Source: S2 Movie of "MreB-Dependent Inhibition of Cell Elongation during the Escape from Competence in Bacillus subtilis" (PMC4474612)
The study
The authors ask how the actin-like proteins MreB, Mbl and MreBH, which act in cell elongation, are expressed and located in the rod-shaped bacterium Bacillus subtilis. They compare exponential growth with stationary phase, when a small fraction of cells becomes competent to take up DNA.

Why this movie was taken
It is part of the basic description of Mbl in exponentially growing cells, for comparison with MreB and with stationary phase. Strain NC122 makes a functional Mbl-GFP fusion at native level (green). It also carries ComGA-RFP, a competence marker, which is not shown here. Cells grew in competence medium at 37°C. Single panel, TIRF microscopy, which lights mainly a thin layer next to the coverslip. Exposure 200 ms; the caption gives 1 image per second over 2 minutes, but the file has 61 frames, so the true interval or duration is uncertain. No clock or scale bar; pixel size not given.

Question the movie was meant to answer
Where is Mbl-GFP in exponentially growing cells, and does its distribution change over time?

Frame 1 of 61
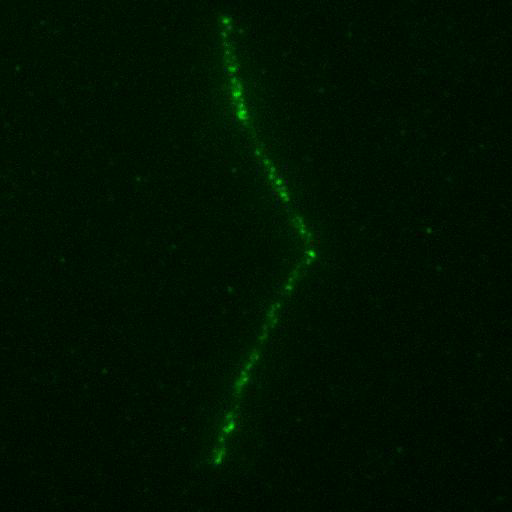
Growing *Bacillus subtilis* cells, joined end to end in a bent chain, hold Mbl in many separate patches along their length rather than as a continuous cable or an even coat. Mbl is an actin-like protein that, in other work, assembles into short filaments on the inner face of the membrane. There it associates with the enzymes that insert new peptidoglycan into the side wall, so that the rod lengthens without widening. Those studies also show that the patches travel around the cell's circumference, powered by wall synthesis itself rather than by filament treadmilling.

Here Mbl-GFP, made at native level, forms bright foci of unequal intensity over a weaker haze, which probably includes smaller assemblies and unassembled protein. Mbl-poor stretches interrupt the chain and probably include septa and poles, where side-wall elongation machinery is usually sparse. However, no membrane stain marks cell borders, and TIRF would also dim any part lifted off the coverslip. The bright focus at the bend may lie near a cell junction.

One frame cannot show motion. The movie tests whether these patches stay put or redistribute; circumferential travel should appear as foci crossing the narrow cell width, then vanishing as others appear.

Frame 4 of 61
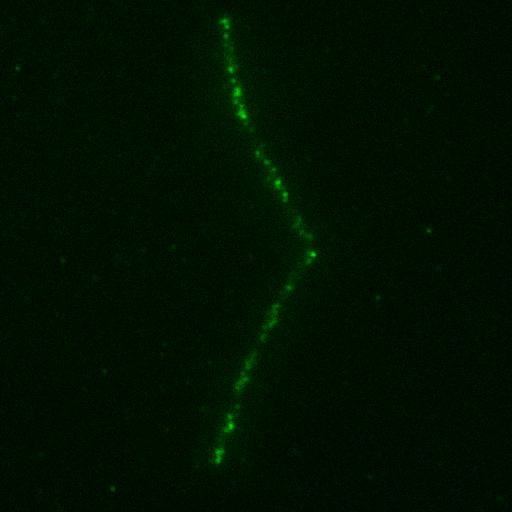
Mbl keeps its patchy layout over these few seconds, but the finer arrangement within the patches is already shifting. The chain holds its place, and most strong foci stay at the same positions along it, including the one at the bend and the bright group at the lower end of the uppermost Mbl-rich stretch. In the next stretch toward the bend, neighbouring foci change relative brightness and their position across the cell. A faint spot also shows in the Mbl-poor gap between these two stretches, so that gap is not strictly empty.

Such small changes fit assemblies starting to slide around the circumference, although filament exchange or noise could also produce them, and no focus can yet be followed across a cell. Other studies report speeds of tens of nanometres per second, so patches should cover only part of a cell's width here, whether frames are one or two seconds apart. Short-term persistence therefore does not mean that Mbl is static.

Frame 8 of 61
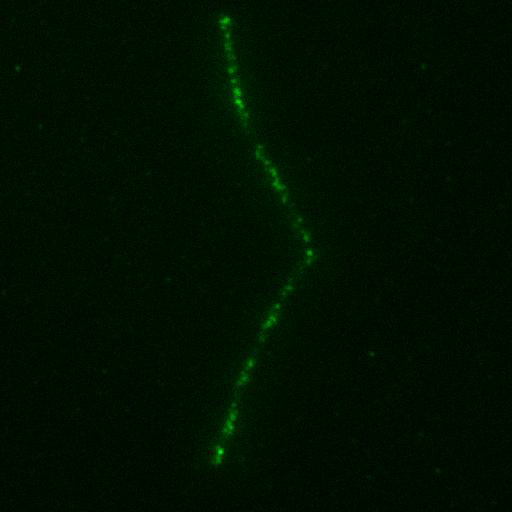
Several Mbl assemblies now travel across the cell width while keeping the same position along the rod, as expected if they circle the circumference. In the Mbl-poor gap below the uppermost stretch, a faint focus moves from the outer (convex) side of the bent chain most of the way to the inner side by frame 8. In the next stretch, the dominant focus also drifts inward and gives way to a short, slanted band, and a focus just above the bend moves inward too. In the lower half of the uppermost stretch, another assembly enters from the inner side and heads outward, so assemblies travel in both directions.

At the bend, a hand-off is more likely than a sideways step. The first bright focus had crept outward; around frame 5 two spots lie side by side, and by frame 6 the inner one dominates while the outer one lingers as a faint spot at the edge. An assembly probably left the TIRF layer as another came into it, although local assembly and disassembly would look similar.

The lowest focus of the uppermost stretch fades while drifting outward, although the first few frames suggested it was stable. The overall patchy distribution persists.

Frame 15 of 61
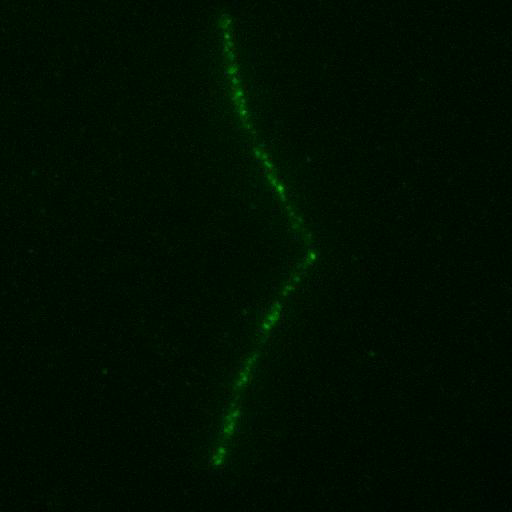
Mbl assemblies now cross the rod from one side to the other, which explains how the pattern persists while its members change. In the lower half of the uppermost stretch, the focus that entered at the inner side earlier moves steadily outward and nears the outer edge by frame 15. A second one enters behind it from the inner side around frame 9, brightening membrane that had been weak, and reaches mid-cell by frame 15. Nearer the gap, a fainter focus travels the opposite way. Each keeps nearly the same position along the rod, as circling assemblies should.

At the bend, the newer focus pauses inward, then slides outward from about frame 10. It therefore seems to follow its predecessor rather than to reverse, although the turning axis makes direction here less certain. The focus just above the bend fades after moving inward.

Not every assembly travels. In the next stretch, the slanted band resolves into a compact focus that stays put for several frames. This mixture is expected: in other studies only about a third of MreB and Mbl patches in this species move directionally, while others diffuse or stay confined, and reversals are very rare (PMC5467245). Bright foci near both chain ends dim, and bleaching may contribute to that.

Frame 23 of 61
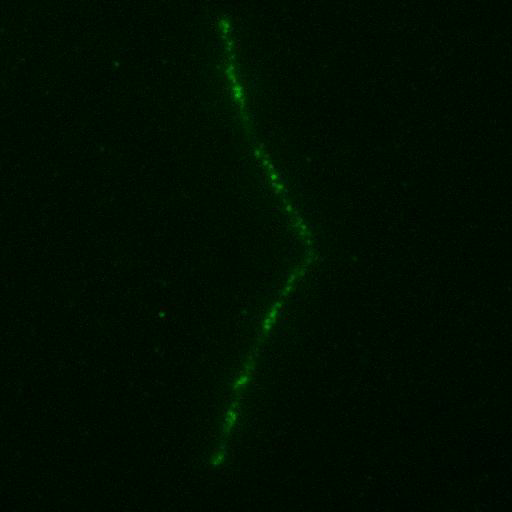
Mbl assemblies keep crossing the illuminated face of the cells and leave at its edges, so much of the turnover is traffic rather than disassembly in place. The bend focus continues outward, dims as it reaches the outer edge and is only haze by about frame 19, as expected if it rolls out of the TIRF layer, though it could also come apart there. Near the lower end of the uppermost stretch, the second outward-moving focus reaches the outer side and fades around frame 19.

Midway between the second stretch and the bend, a focus enters at the outer side around frame 16 and moves inward past the cell's midline by frame 23. Just below the bend, a faint focus crosses outward as another crosses inward, so assemblies pass in opposite directions within a short length of rod. In the second stretch, an inward traverse is followed from about frame 17 by an outward one at almost the same axial position. This could be a rare reversal or a second assembly.

Other sites change more slowly. Higher in the uppermost stretch, a group intensifies, which bleaching cannot explain. In the lower arm, a group condenses into a band slanted across the rod, as a circumferentially oriented filament or close neighbours would appear, and it stays in place.

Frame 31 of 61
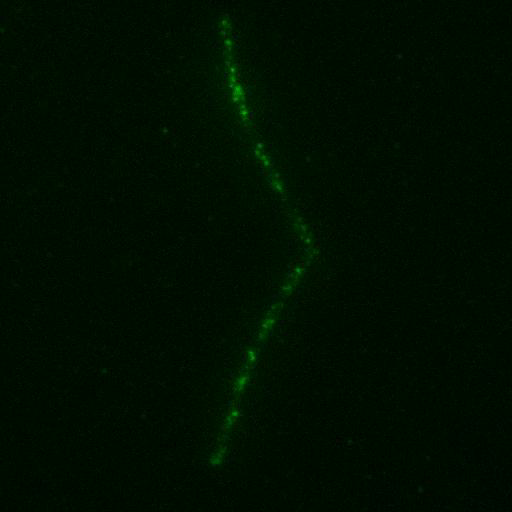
Mbl assemblies now pass one another in opposite directions in the same part of the chain, so much of the pattern is transient occupancy by circling assemblies rather than fixed zones. Just below the bend, a focus enters at the outer side and moves inward past mid-cell by frame 31, brightening on the way. A fainter neighbour slightly farther down travels outward over the same frames. Such opposed motion fits assemblies that move independently, as in other studies, and cannot come from the chain rolling or drifting as a whole.

In the lower arm, a focus appears at the inner side of the weak stretch above the slanted band and starts outward. At the dim lower end of the uppermost stretch, a focus enters from the outer side. Conversely, the focus midway between the second stretch and the bend finishes its inward passage and disappears by about frame 26, leaving a wider gap. This refines the first note: only gaps that persist, such as the one below the uppermost stretch, remain good candidates for cell junctions.

The slanted band becomes more compact without crossing, so not all assemblies are circling. Wall synthesis probably drives those that do, as known from other work, but nothing here reports synthesis itself.

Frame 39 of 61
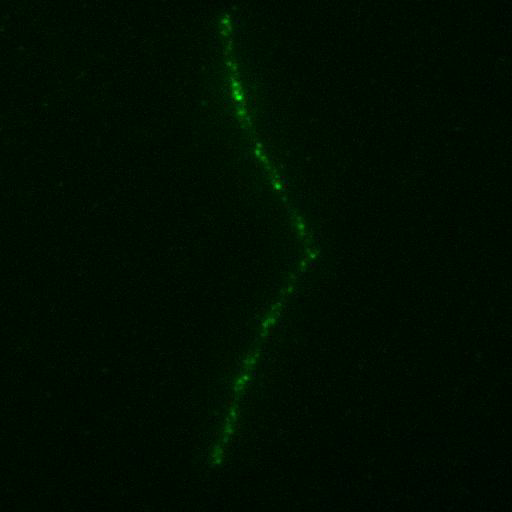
Mbl assemblies complete full crossings of the illuminated face in both directions. Just below the bend, the inward-moving focus reaches the inner edge and fades there by about frame 36, some 13 frames after it entered. In the lower arm, the focus above the slanted band travels the other way and dims at the outer edge by about frame 38. Near the lower chain end and in the uppermost stretch, further foci enter from the inner side around frame 31 and move outward. Appearance at one edge, passage at constant axial position and loss at the other are what circling predicts; assembly and disassembly in place would not produce that sequence.

Mbl also reoccupies the bend, where its signal had fallen to haze. A faint focus at the outer edge is seen by about frame 35, and a brighter one lies farther inward by frame 38 while a weaker spot remains at the edge, so two assemblies may be involved. Just above the bend, a focus appears by frame 38.

Other assemblies stay in place. In the second stretch, a diffuse patch condenses into a compact focus, and the uppermost cluster sharpens into a few very bright spots, perhaps through overlap or growth. The slanted band persists. The gap below the uppermost stretch remains a candidate cell junction.

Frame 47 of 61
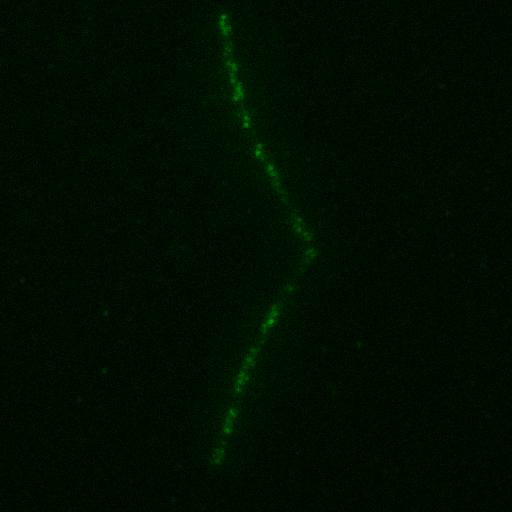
Mbl assemblies keep arriving and leaving by moving across the cells, while very bright spots loosen into weaker ones. In the uppermost stretch, the very bright spots begin to dim after frame 40 and by frame 42 give way to several moderate foci along the rod. One member of that cluster has been moving outward and reaches the outer side by about frame 45, which favours temporary overlap of neighbours over stable merging, though partial disassembly is possible.

In the second stretch, the compact focus fades over several frames while another, farther from the bend, enters from the outer side and drifts inward. Both are visible around frames 42–43, so this is replacement by a separate assembly rather than sliding along the axis. The bend focus moves inward from about frame 40 and becomes diffuse after frame 43, so this second visit is also a passage. Near the lower chain end, a focus completes an outward crossing around frame 42.

At the lower end of the uppermost stretch, foci strengthen; one enters at the inner side around frame 41 and moves outward, while another beside the gap shifts only slowly. In the lower arm, the long-lived slanted band reshapes into an axially extended group, so even slow assemblies reorganise. The gap below the uppermost stretch persists, still consistent with a cell junction.

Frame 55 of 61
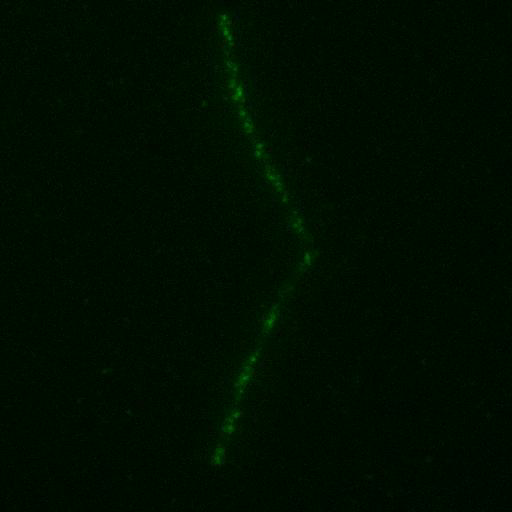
Mbl returns to the bend for a third time, so this membrane can host successive assemblies without keeping a permanent one. The diffuse signal there sharpens into a compact focus by frame 52, which sits slightly inward and toward the lower arm while haze remains at the outer edge. It shifts little afterwards, unlike the earlier visitors, and because the rod axis turns here its motion cannot be assigned to circumferential travel.

Elsewhere, crossings continue. Just above the bend, the focus nearest it moves inward and fades at about frame 54. In the lower arm, the isolated focus likewise drifts to the inner side before fading to haze. At the lower end of the uppermost stretch, an outward-moving focus nears the outer side by about frame 51.

In the second stretch, the newer focus gives way around frames 50–51 to signal nearer the bend, then to a string of weaker foci, as exchange between separate assemblies would produce. The once-slanted group becomes dimmer and more compact, while farther down that arm a focus strengthens around frames 48–51. Bleaching may contribute to the losses, but not to these gains.

Foci at the lower end of the uppermost stretch extend closer to the gap below it, which narrows yet persists, so its status as a junction stays tentative.

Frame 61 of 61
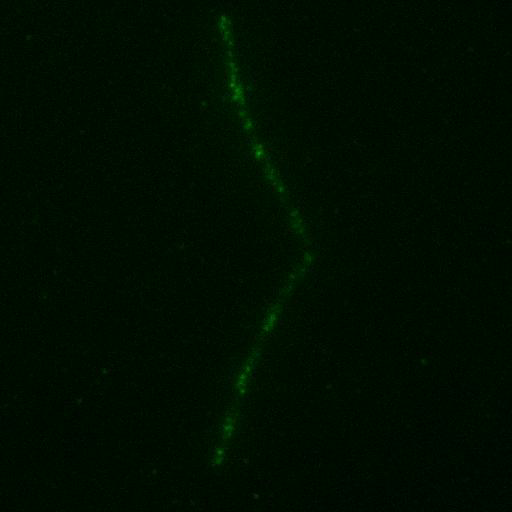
Mbl assemblies keep circling and exchanging to the end of the movie, while the overall patchy pattern survives. Near the upper chain end, a focus crosses from the outer side past mid-cell by about frame 60. At the top of the second stretch, two neighbouring foci are similarly bright until frame 59; then the upper one fades and the lower one brightens, leaving one compact focus by frame 61. Farther along, that stretch mostly falls to haze. The bend focus weakens after about frame 58, while faint foci occupy the weak membrane below it. The gap below the uppermost stretch persists, though no septum can be confirmed.

So, in these growing cells, Mbl occupies discrete membrane patches, and about a third of those that can be followed move steadily across the rod, nearly perpendicular to its axis and about equally in both directions. A crossing of the illuminated face typically takes about 8–13 frames. Several run from one edge to the other, so circumferential travel is seen directly, although the far side of the cell is hidden. The remaining patches stay confined, wander or cannot be followed well enough, and assembly and disassembly may contribute to their turnover. Wall synthesis probably powers the travel, as known from other work, but it is not reported here.

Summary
Mbl, an actin-like protein, forms short membrane-bound assemblies that in other studies work with peptidoglycan-synthesizing enzymes as the rod elongates, wall synthesis driving them around the circumference. In this chain, Mbl occupies separate patches from frame 1 to frame 61. Within that lasting layout, about a third of the trackable assemblies move steadily across the rod at nearly constant axial position, in both directions. Early examples cross the gap below the uppermost stretch (frames 2–8) and the uppermost stretch itself (frames 3–16 and 9–19). Just below the bend, one assembly crosses inward (frames 23–36) as a neighbour crosses outward (frames 23–31), and in the lower arm another crosses outward (frames 26–39). The bend is visited repeatedly: one focus replaces another around frames 5–6 and leaves at the outer edge by frame 19, and new ones come around frames 35–38 and 52. Other assemblies barely move, such as the slanted lower-arm band, which reshapes by frame 47. Signal in the chain falls by roughly 40% overall, with a partial recovery around frames 27–35. The fall is probably mostly bleaching, yet local gains continue to frame 61.

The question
The movie answers it for exponential growth. Mbl-GFP lies in discrete, unequal patches along the growing cells, with no continuous cable visible (frames 1, 31 and 61), and Mbl-poor bands persist at several places that may be cell junctions. The distribution changes over seconds to tens of seconds, largely because assemblies circle: foci enter at one side, cross the illuminated face in about 8–13 frames and leave at the other (frames 3–16, 23–36, 26–39, 31–42). Confined patches, exchange, assembly and disassembly account for some of the rest. This mixture matches published work, in which about a third of patches move directionally (PMC5467245). TIRF hides the far side, so full turns are not seen. Against the companion MreB movie, whose patches are reported at 62 nm/s, Mbl advances a little over half as far per frame, about 35 nm if the magnification is the same. That would be about 35 nm/s at one frame per second and half that at two seconds, so a movie of about one minute seems likelier, but this is not settled. In the companion stationary-phase Mbl movie, patches stay in place over 31 frames without crossings, so motion seems to belong to growing cells. One movie of each condition, without the competence marker, cannot say what competence itself changes.

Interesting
1. Mbl remains enriched in the lower half of the uppermost stretch in frames 1, 8, 31, 47 and 61, although individual foci cross it and leave. This region may favour repeated assembly or wall synthesis, or simply lie closer to the coverslip. I am fairly sure of the enrichment, unsure of its cause. Time-averaged Mbl maps with a membrane dye and a pulse of fluorescent D-amino acid would test this.

2. Assemblies a few hundred nanometres apart cross in opposite directions at the same time, for example just below the bend around frames 23–31, and inward and outward crossings are about equally common. Each machine therefore seems to set its own direction, with no shared handedness. Confidence is high for the opposed motion, moderate for independence, since neighbours could still influence each other. Many cells tracked with septa marked would show whether direction depends on neighbours.

3. The chain lengthens by no more than about 1%, and landmarks stay nearly in place, despite this traffic. If the movie lasted 2 minutes, growth on the slide was probably slow; about 1 minute would make this less surprising. Confidence is low to moderate, because Mbl marks cell ends poorly. Longer timestamped phase-contrast and TIRF imaging, with and without a wall-synthesis inhibitor, would relate elongation to Mbl movement.

